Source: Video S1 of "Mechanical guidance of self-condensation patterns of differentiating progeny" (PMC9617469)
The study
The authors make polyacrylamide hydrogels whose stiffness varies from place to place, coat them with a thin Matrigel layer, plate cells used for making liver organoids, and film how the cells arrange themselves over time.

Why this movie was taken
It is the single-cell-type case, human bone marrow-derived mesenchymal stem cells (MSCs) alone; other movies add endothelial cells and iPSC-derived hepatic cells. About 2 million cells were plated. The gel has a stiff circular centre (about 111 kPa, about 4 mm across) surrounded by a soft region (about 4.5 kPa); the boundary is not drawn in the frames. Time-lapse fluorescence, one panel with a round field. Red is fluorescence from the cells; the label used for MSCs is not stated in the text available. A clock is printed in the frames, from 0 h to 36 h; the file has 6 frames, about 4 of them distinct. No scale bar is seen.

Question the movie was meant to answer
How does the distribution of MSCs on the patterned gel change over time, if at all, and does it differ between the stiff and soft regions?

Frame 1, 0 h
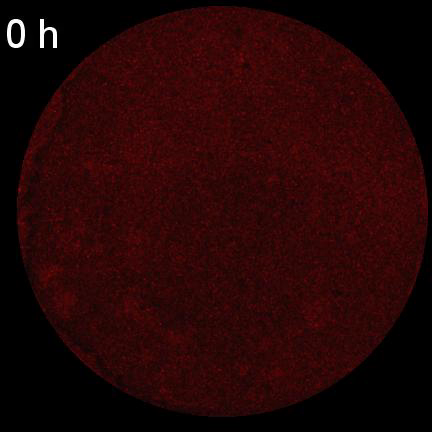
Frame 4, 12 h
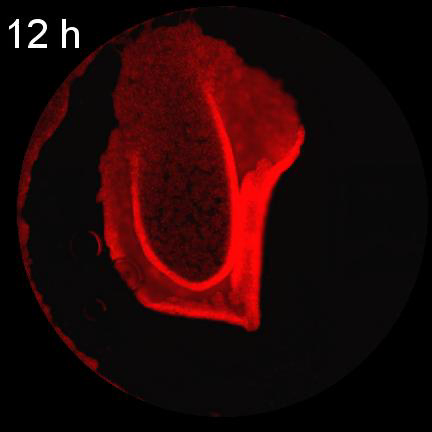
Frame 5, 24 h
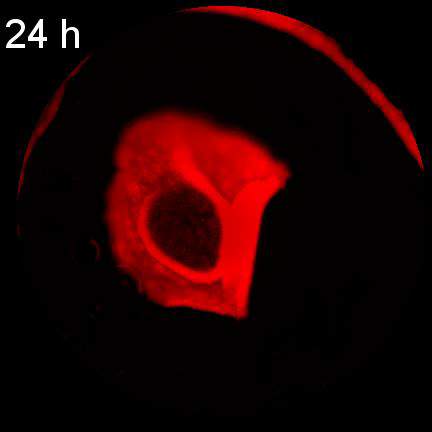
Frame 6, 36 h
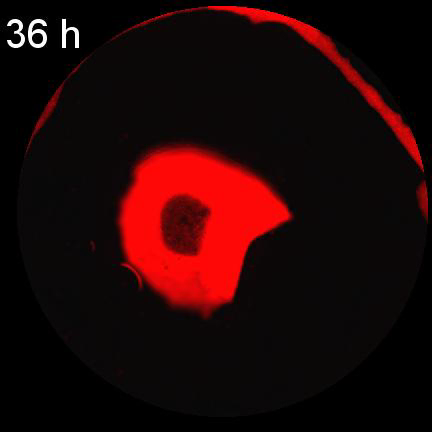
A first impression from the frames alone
A thin cell layer stays in place while the dense rim closes around it. The area inside the ring is mottled and clearly brighter than the bare gel outside. The notes report that its pattern keeps register from 6 h to 24 h. Cells therefore seem to remain beside a sheet that moved a long way. Inference: cells were plated densely, so an upper cohesive layer may have separated from a basal layer still held by integrins, with the basal layer continuing under the rim. Alternatively the patch is a single layer being gathered or peeled at its border. Firm adhesion to stiff gel fits both but is not shown.

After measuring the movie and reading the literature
Still cell floor inside a closing thick ring
While most of a stem-cell sheet pulls in to form a thick ring, the thin cell layer in its middle keeps its texture and brightness and is lost mainly from its edge, as the paper itself largely describes and draws.

When bone-marrow stem cells are plated as a sheet on a gel with a stiff centre, the outer sheet retracts and heaps into a thick rim. The first reader noticed a dim mottled patch inside the rim and proposed that it is a layer of cells left in place. What could not be tested comes first: this dish has no sections, no sparse labelling and no uniform-stiff control, and there is no trustworthy fixed mark, so layering, adhesion and absolute stillness stay open.

What is seen is solid. The patch is about 45-50 units above bare gel at 12 and 24 h, while light outside the rim falls to a few units. Its texture survives: 58 of 61, 19 of 21 and 14 of 14 local blocks share one shift over the last three intervals, against 0 of 25 in a flipped control. The layer is compressed by 4%, 12% and 15% in area, while its visible area falls to about 40% at each of the last two steps. In this dish it is lost mainly at its edge.

The pattern recurs in one of two other movies. With endothelial cells, texture is kept, and at 6-12 h the loss is again at the edge; from 12 to 36 h, however, shrinkage explains most of the small loss, and peripheral marks shift against the patch by 7-13 px. That movie also shows one picture twice, at 12 and 24 h. In the three-cell mixture the centre loses its pattern by 12 h.

The first reader's leading cause, an upper sheet separating from a basal layer that continues under the rim, is not supported. The patch does not dim, vacated soft gel is bare, and the old texture cannot be found where the rim has arrived, though it is recovered when added back at half contrast. A faint or blurred floor would be missed. A single layer that the rim gathers or overrides from the edge is simpler. Firm adhesion remains inference, and by 36 h the authors' estimated stiff circle is mostly filled by rim.

The finding is in the source paper, which says centre cells 'remained almost static', explains it by strong adhesion of a sheet on stiff gel, plots a low but non-zero centre and draws a thin floor between thick walls. The nearest other paper opened concerns RAS-driven epithelial bilayers that contract, a different system. What is added is modest: register, edge-dominated loss in the stem-cell dish, and a limited negative test for a hidden layer.

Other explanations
1. An upper layer separates and a basal layer stays and continues under the rim (about 15%). Against: no dimming of the patch from 6 to 24 h; no residue on the soft gel; 12 h texture absent from ground covered by 24 h (0.02-0.03, elsewhere about 0.1), and 0.07 over 6997 px in mmc3. Injected texture is recovered at half contrast (0.21; 0.17 with mild blur) and full contrast (0.39), but not at quarter contrast, nor at half contrast with strong blur. For: the rim is thick and defocused, so a faint floor could be missed; the test also cannot tell overriding from gathering.
2. Patch shrinks as a whole: a part of the change, not most of it, in the MSC movie (area 0.884 against 0.37 at 12->24 h), so under 5% as the full account there; it may be the main account in mmc3 12->36 h.
3. Scatter over bare gel (under 3% at 12-24 h). Against: retained texture and steep fall-off outside. At 36 h haze probably contributes.
4. Codec carry-over (about 3%). Against: texture moves with a non-zero shift and the patch is in published Fig 5A. Not fully excludable from six compressed frames.
5. The interior of any retracting sheet keeps its pattern because tension balances there, without special adhesion (about 30%; overlaps with the main account). Cannot be tested without a uniform-stiff dish.

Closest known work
PMC9617469 (opened; source): same event, static centre and concave ring, same adhesion explanation; lacks the measurements above. PMC8514103 (opened, passages): oncogenic RAS turns MCF10A monolayers on soft polyacrylamide into two layers that then contract by active dewetting; nearest to the two-layer idea, but epithelial, oncogene-driven, uniform gel, and no still floor within a closing ring in the passages read. PMC8786814 (abstract only): theory of cohesive monolayers on a stiffness gradient. PMC11285874 (abstract only): aggregates spreading on adhesive patterns, the reverse process. PMC6753015 (seen only as a reference in PMC8514103, not opened): active wetting of epithelial tissues. Left as new: only the measured register, the share of loss at the border, and the negative test for a clearly visible layer under the rim.

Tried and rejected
Scatter. Whole-patch contraction as the main cause in the MSC dish. A sharp basal layer visible under the rim. Mass balance as a layer test: field total falls 5.48M to 4.71M, undecidable with saturation. Fixed marks as drift reference: weak in the main movie, and in mmc3 they disagree with the patch core. Early mmc3 masks spilled onto bare gel and were redone; mmc3 covered zone at 12->36 h, 196 px, too small to use. Whole-patch correlation in mmc3 falls to 0.66 and 0.52 because of non-uniform displacement.

